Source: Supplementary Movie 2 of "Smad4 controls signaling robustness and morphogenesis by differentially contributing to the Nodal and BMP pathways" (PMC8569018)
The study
The authors delete smad4a, the main smad4 gene expressed in the early zebrafish embryo, and test what this does to signalling by two TGF-β family morphogens, BMP and Nodal, and to the shape of the embryo. Smad4 is a transcriptional effector described as shared by both pathways.

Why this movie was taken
It follows the overall development of a living MZsmad4a embryo, which lacks both maternal and zygotic smad4a; Supplementary Movie 1 is the wild-type counterpart. PSmOrange mRNA was injected at the 1-cell stage, so nuclei are labelled as a mosaic (white on black; not every nucleus is labelled). It is a single-panel rendering of 3D data from a MuVi-SPIM light-sheet microscope. Filming starts at mid-gastrulation, with one frame every 5 min; the printed clock runs from 0:00:00 to 11:35:00 (h:min:s). Scale bar 100 µm. The orientation of the embryo is not stated.

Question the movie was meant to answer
How do the cells move and how does the embryo change shape from mid-gastrulation onwards when smad4a is missing?

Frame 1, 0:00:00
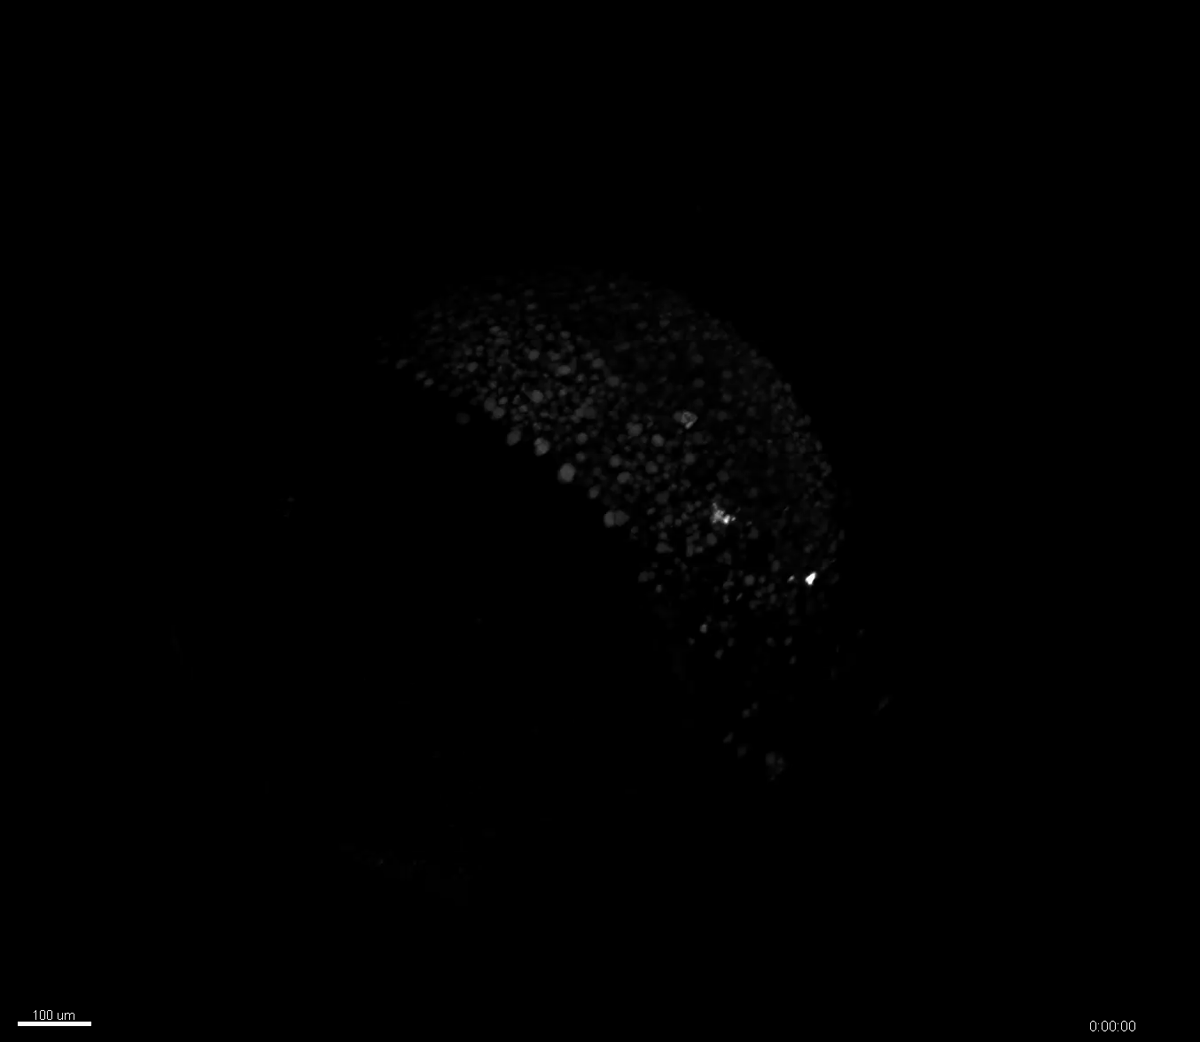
A zebrafish gastrula is a cap of cells spreading over one large yolk cell. Deep cells, which build the embryo, lie between a thin enveloping layer and the yolk syncytial layer, whose nuclei share the yolk cell's cytoplasm. In wild type, the sheets move toward the vegetal pole (epiboly), marginal cells internalise as mesendoderm, and cells converge dorsally and extend the head-to-tail axis. Nodal from the margin induces mesendoderm, while a BMP gradient, highest ventrally, patterns the dorsal-ventral axis and influences convergence. Receptors for each ligand phosphorylate their own Smads, which normally partner with Smad4 to control genes. Removing maternal and zygotic smad4a therefore asks which movements need that shared partner, although other smad4 genes might compensate.

Here, epiboly is under way but incomplete: PSmOrange-labelled nuclei form a curved cap ending at a fairly distinct margin, beyond which the yolk is almost free of labelled nuclei. Nuclei are crowded near this margin, and the large, bright ones along its edge are probably yolk syncytial or enveloping-layer nuclei. The sparser flank may reflect mosaic labelling or weak detection rather than fewer cells. No body axis is recognisable yet, and one frame cannot show whether internalisation or convergence is normal.

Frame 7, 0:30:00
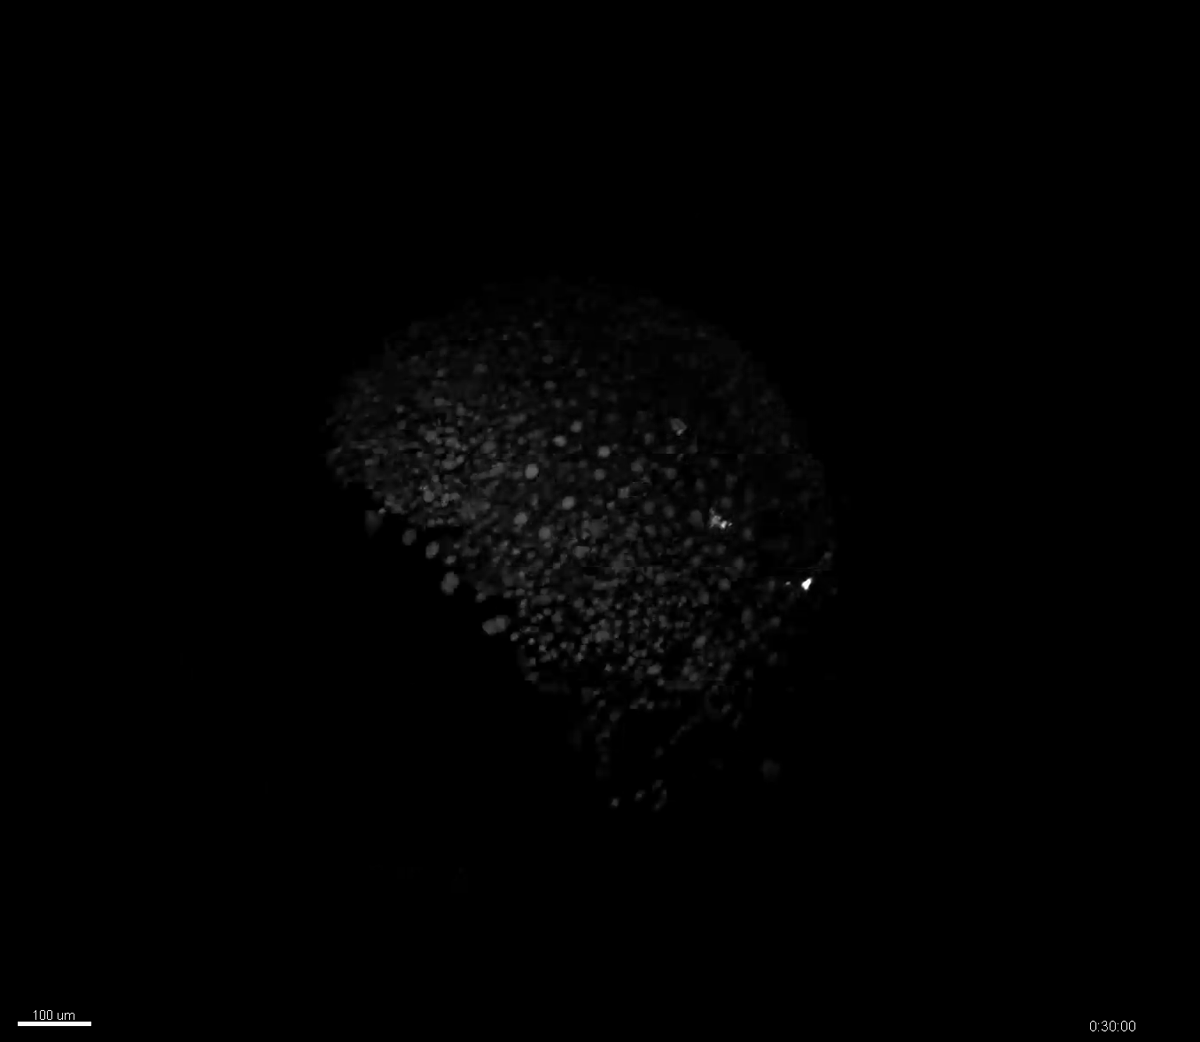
Epiboly continues without smad4a: the cell cap and its leading edge move steadily toward the vegetal pole and cover more yolk. The large marginal nuclei advance as an ordered row, staying just ahead of the small, crowded nuclei. This fits yolk syncytial nuclei moving with the margin, though enveloping-layer nuclei remain possible. In wild-type embryos, actomyosin in the yolk syncytial layer pulls the attached enveloping layer while deep cells intercalate and spread; that machinery probably works here too.

The row shifts about 200 µm in 30 minutes, faster than typical epiboly, and labelled nuclei well behind the edge move at a similar pace. Embryo rotation therefore probably adds to the apparent advance; the few stationary bright clumps may be debris outside the embryo.

Crowded nuclei now occupy the formerly sparse flank, so its sparseness was not simply a fixed gap in mosaic labelling. No axis has condensed, and internalisation and dorsal convergence remain unresolved.

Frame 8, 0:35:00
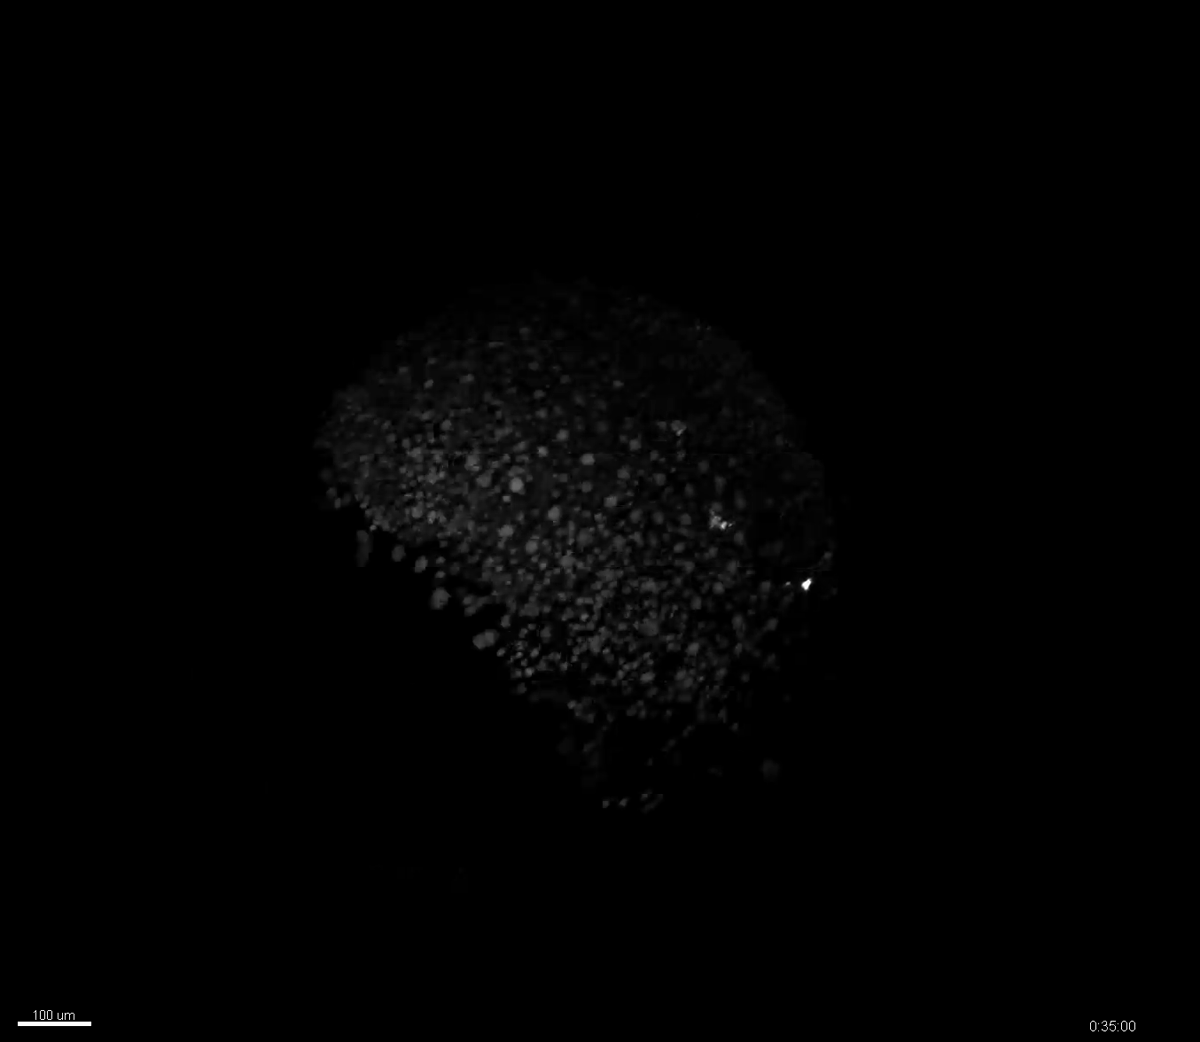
The vegetalward flow continues, and all the labelled nuclei here move almost as one. The large marginal nuclei advance about 25 µm in five minutes, and the large, widely spaced nuclei farther back, probably in the enveloping layer, cover a similar distance. The marginal row keeps its order and its spacing from the crowded small nuclei behind it, so the layers have not sheared apart. That fits enveloping-layer, deep and yolk syncytial nuclei being carried together.

At roughly 5 µm/min, this still seems fast for epiboly alone. Nuclei nearer the animal side also travel more sideways than those at the margin, which supports added rotation of the embryo. The bright clumps stay put while neighbouring nuclei pass them, so they are probably outside the moving tissue.

No axis condenses and no region narrows. Five minutes is too short to judge how convergence proceeds without smad4a.

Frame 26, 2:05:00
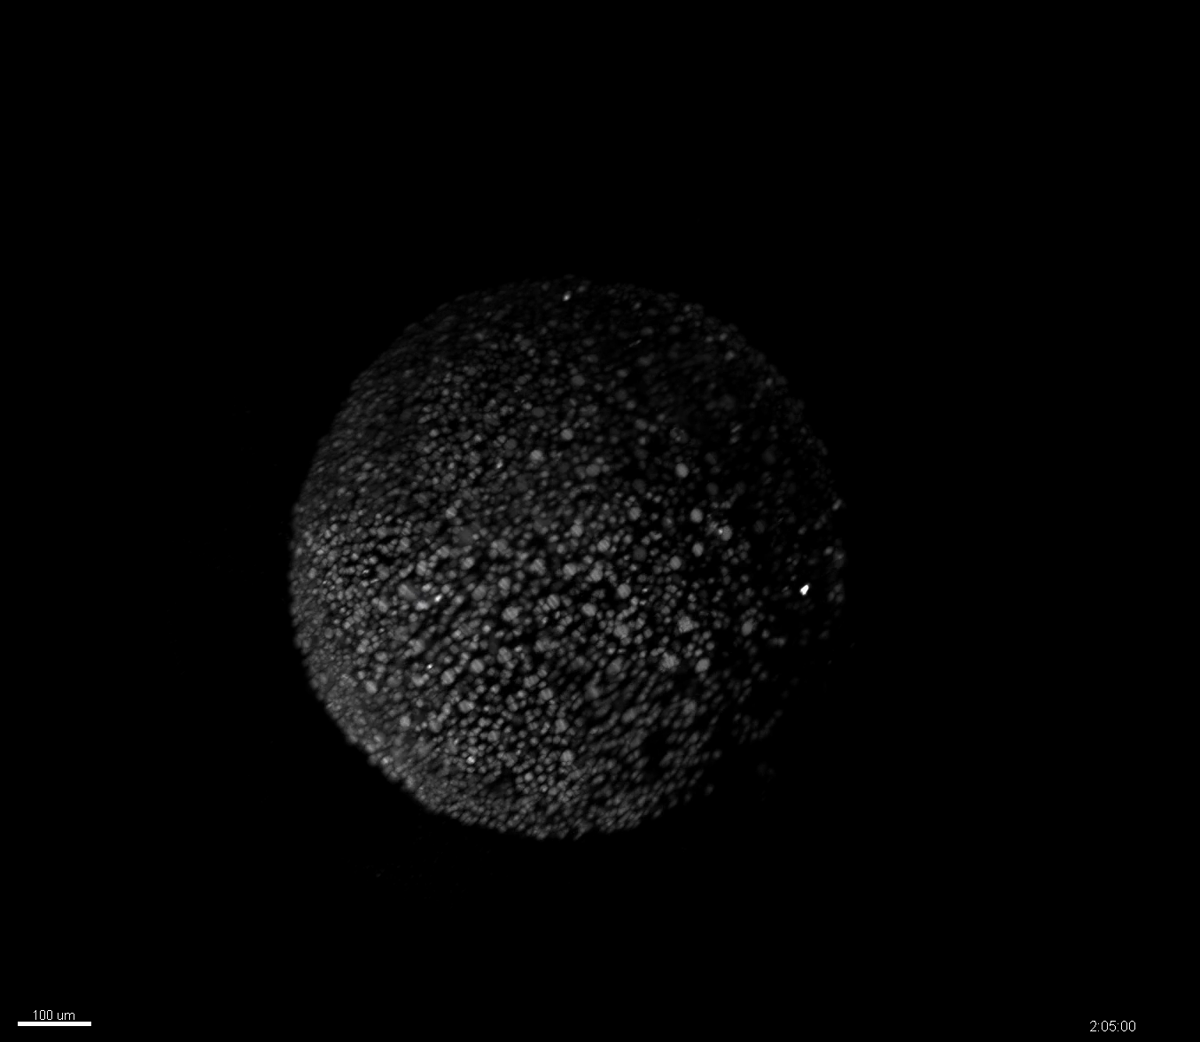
The cell sheet spreads far enough without smad4a to cover all the yolk visible here, so the machinery driving epiboly works at least to this late stage. The marginal row of large nuclei stays just ahead of the crowded small nuclei until about 1:05, then slips out of view. The last flat edge then rounds out, and labelled nuclei now surround the visible outline. Whether the opening over the yolk has closed remains hidden.

From about 1:20, the scattered large nuclei, probably enveloping-layer nuclei, move much less. This slowdown suggests that much of the early rapid flow was whole-embryo rotation, as suspected.

Small nuclei, probably deep cells, are more crowded along one flank, but no narrow, raised axis is recognisable. In wild type, dorsal convergence normally makes one apparent by the end of epiboly. Its absence could mean altered convergence, as expected if BMP patterning fails, but the axis may simply lie on the unseen side. This view does not resolve internalisation, and therefore Nodal-dependent mesendoderm.

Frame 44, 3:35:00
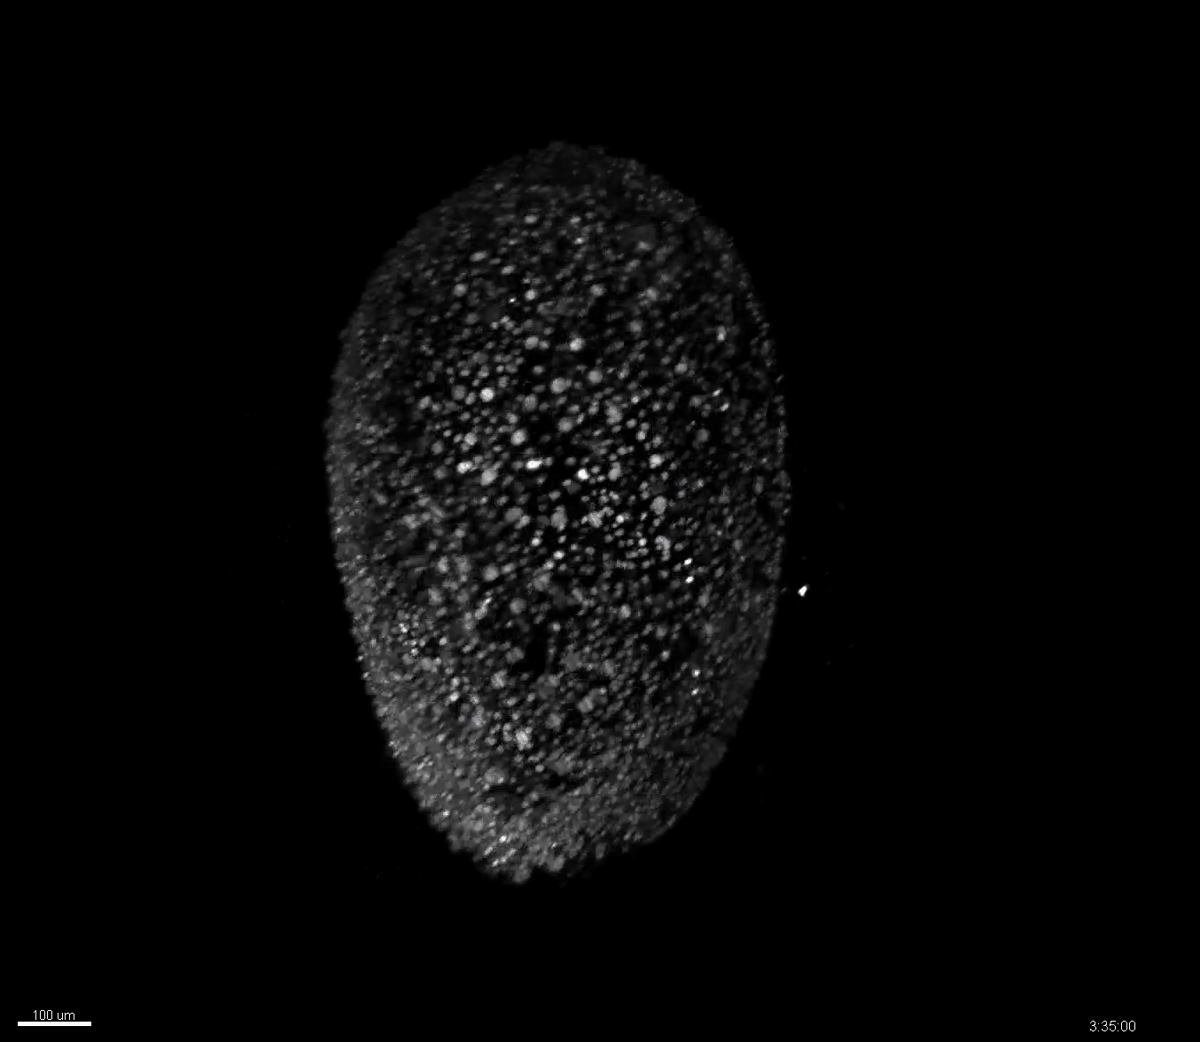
Without smad4a, the embryo stretches from a near-sphere into an egg shape instead of building a recognisable axis on one side. Its length grows from about 770 to 1,010 µm while its width falls from about 760 to 630 µm. Elongation starts around 2:20; most of the narrowing occurs by 2:50, and lengthening continues to 3:35. The labelled surface patches remain in view as they shift, so rotation alone cannot explain the change.

Length gained as width is lost suggests the yolk is being squeezed. Both flanks narrow, and small nuclei crowd toward one tapering end. In zebrafish lacking BMP signalling, dorsal tissue extends around the circumference and its convergence constricts the yolk, giving this shape. Loss of BMP output is therefore the likeliest cause, strengthening the earlier suspicion about convergence. If the constricting band includes mesoderm, some Nodal signalling probably persists, but these nuclei do not reveal fate.

Bright, compact nuclei become more frequent, some paired; they could be dividing or dying.

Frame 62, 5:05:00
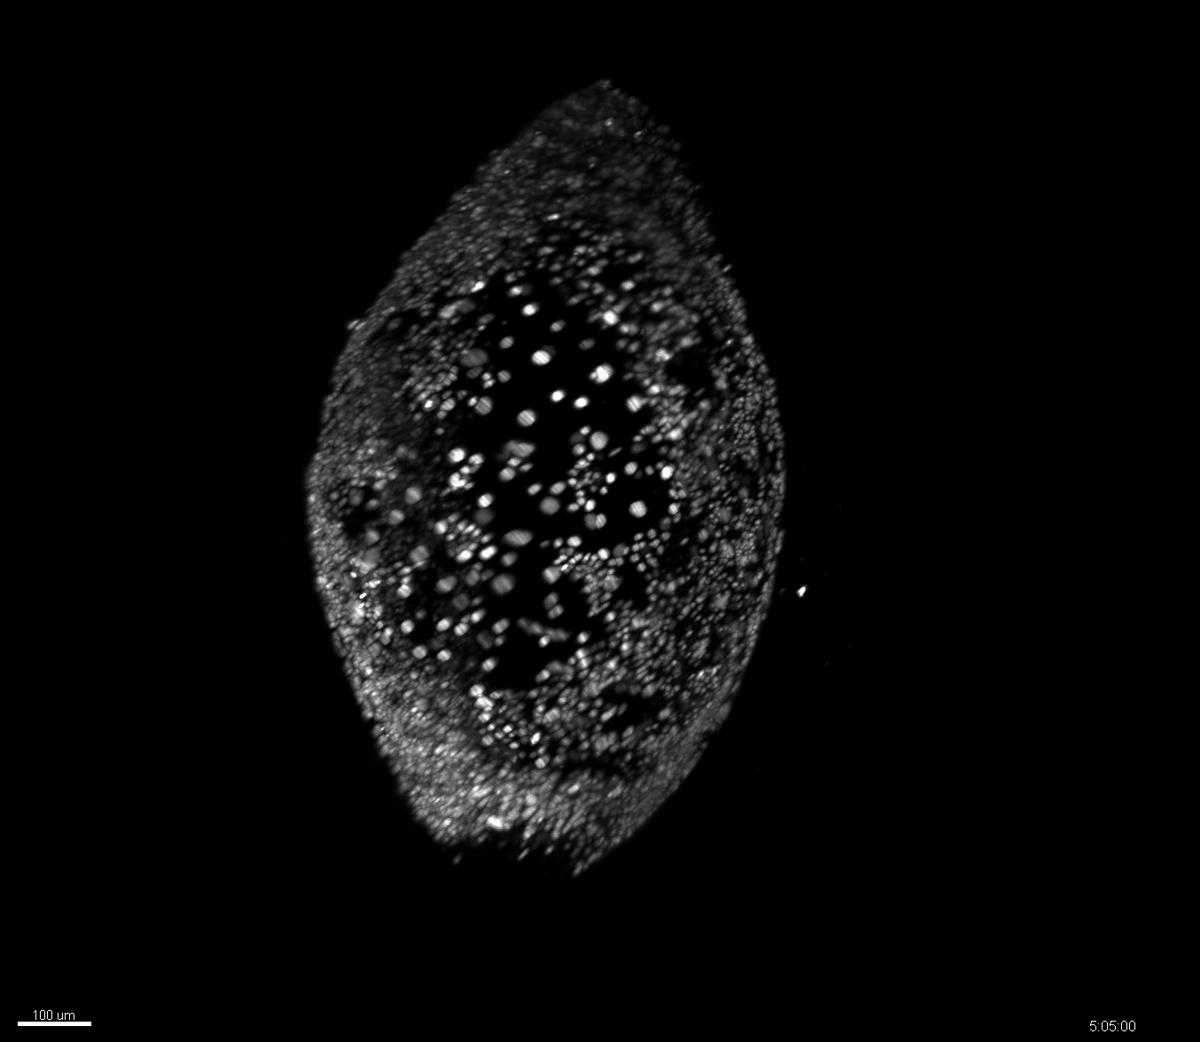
Deep cells now separate from the surface layer without smad4a, vacating the side facing us and packing into the flanks and ends. Gaps among small nuclei widen from about 4:05 and merge by 4:20, leaving mainly large, well-spaced nuclei, probably of the enveloping layer, with some yolk syncytial nuclei possible beneath. Small clusters persist as islands, so clearing is uneven. The flanks are densely filled, which favours relocation over label loss, although some death is possible.

The embryo lengthens to about 1,100 µm by 4:05 and then holds, while its middle stops narrowing. The end opposite the earlier crowded one draws into a point, so tissue now tapers at both ends around a yolk-filled middle.

Convergence therefore still operates. Dorsalised tissue contracting around the yolk after BMP loss remains a likely explanation, but clearing alone is not abnormal: in the wild-type counterpart, deep cells also leave the face beside the axis, about two hours earlier. An axis on the hidden side could therefore be drawing cells away here too. Nodal-dependent fates remain unseen.

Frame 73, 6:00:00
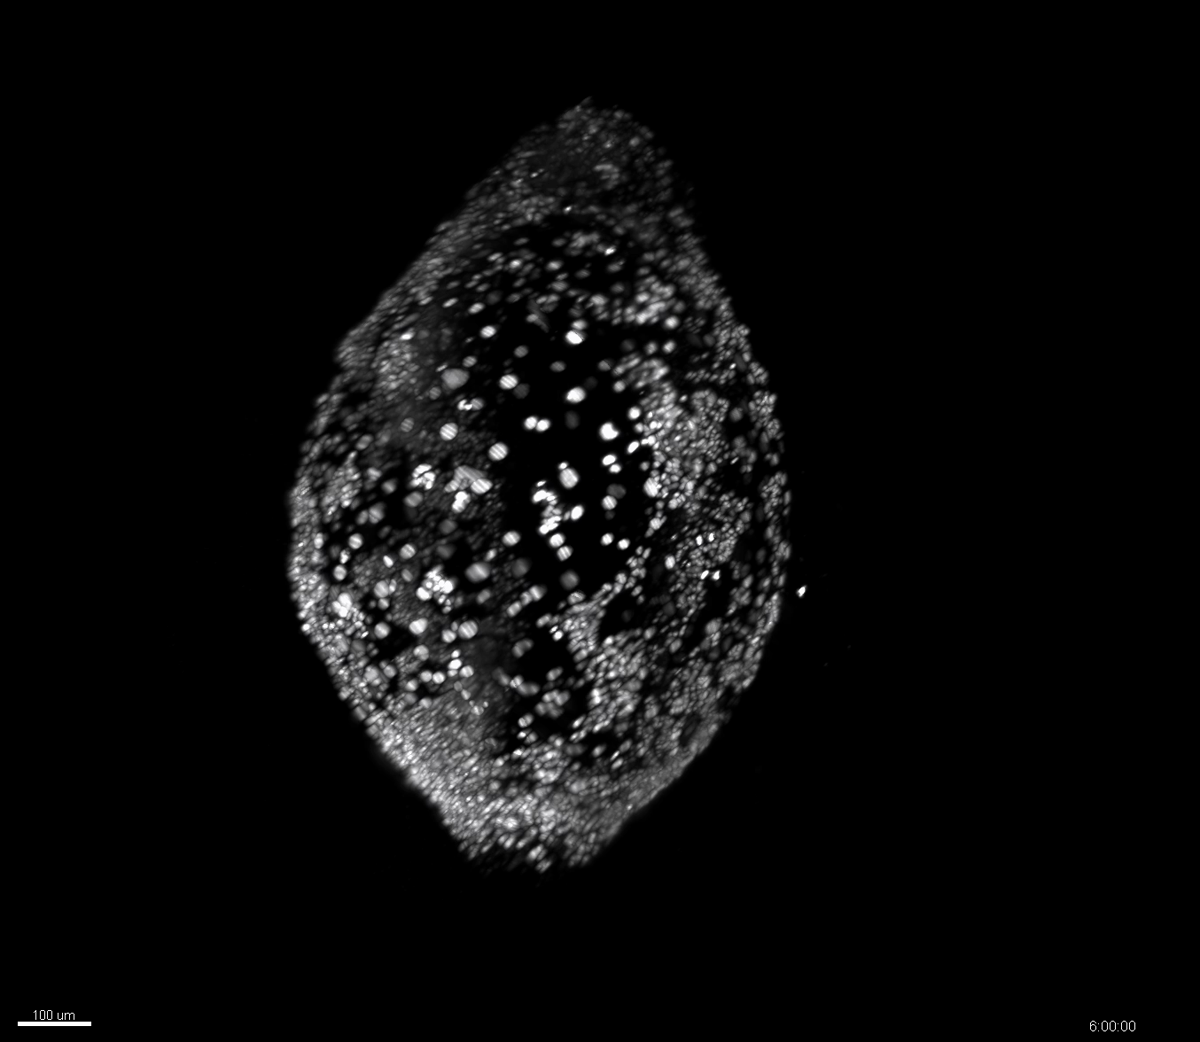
Without smad4a, the deep cells left over the yolk gather into compact islands and cords, and elongation has stalled. A cluster near one flank tightens by about 5:25, and the central island narrows into a strand that reaches the opposite flank by 6:00. Both flanks, evenly packed before, now break up as gaps open among their small nuclei. Cells that cohere more strongly to each other than to the yolk surface would probably coalesce like this; death could add to the gaps, but most clusters persist rather than fade. The large, probably enveloping-layer nuclei stay spread out, so the cover seems intact.

The embryo shortens slightly, from about 1,090 to 1,050 µm, and its middle widens to about 690 µm, so the extension inferred earlier has not continued overall. The pointed end becomes a knob with a concave shoulder, fitting local constriction pushing yolk into the middle. That remains compatible with BMP loss, but no nuclear pattern here reveals axial or Nodal-dependent fates.

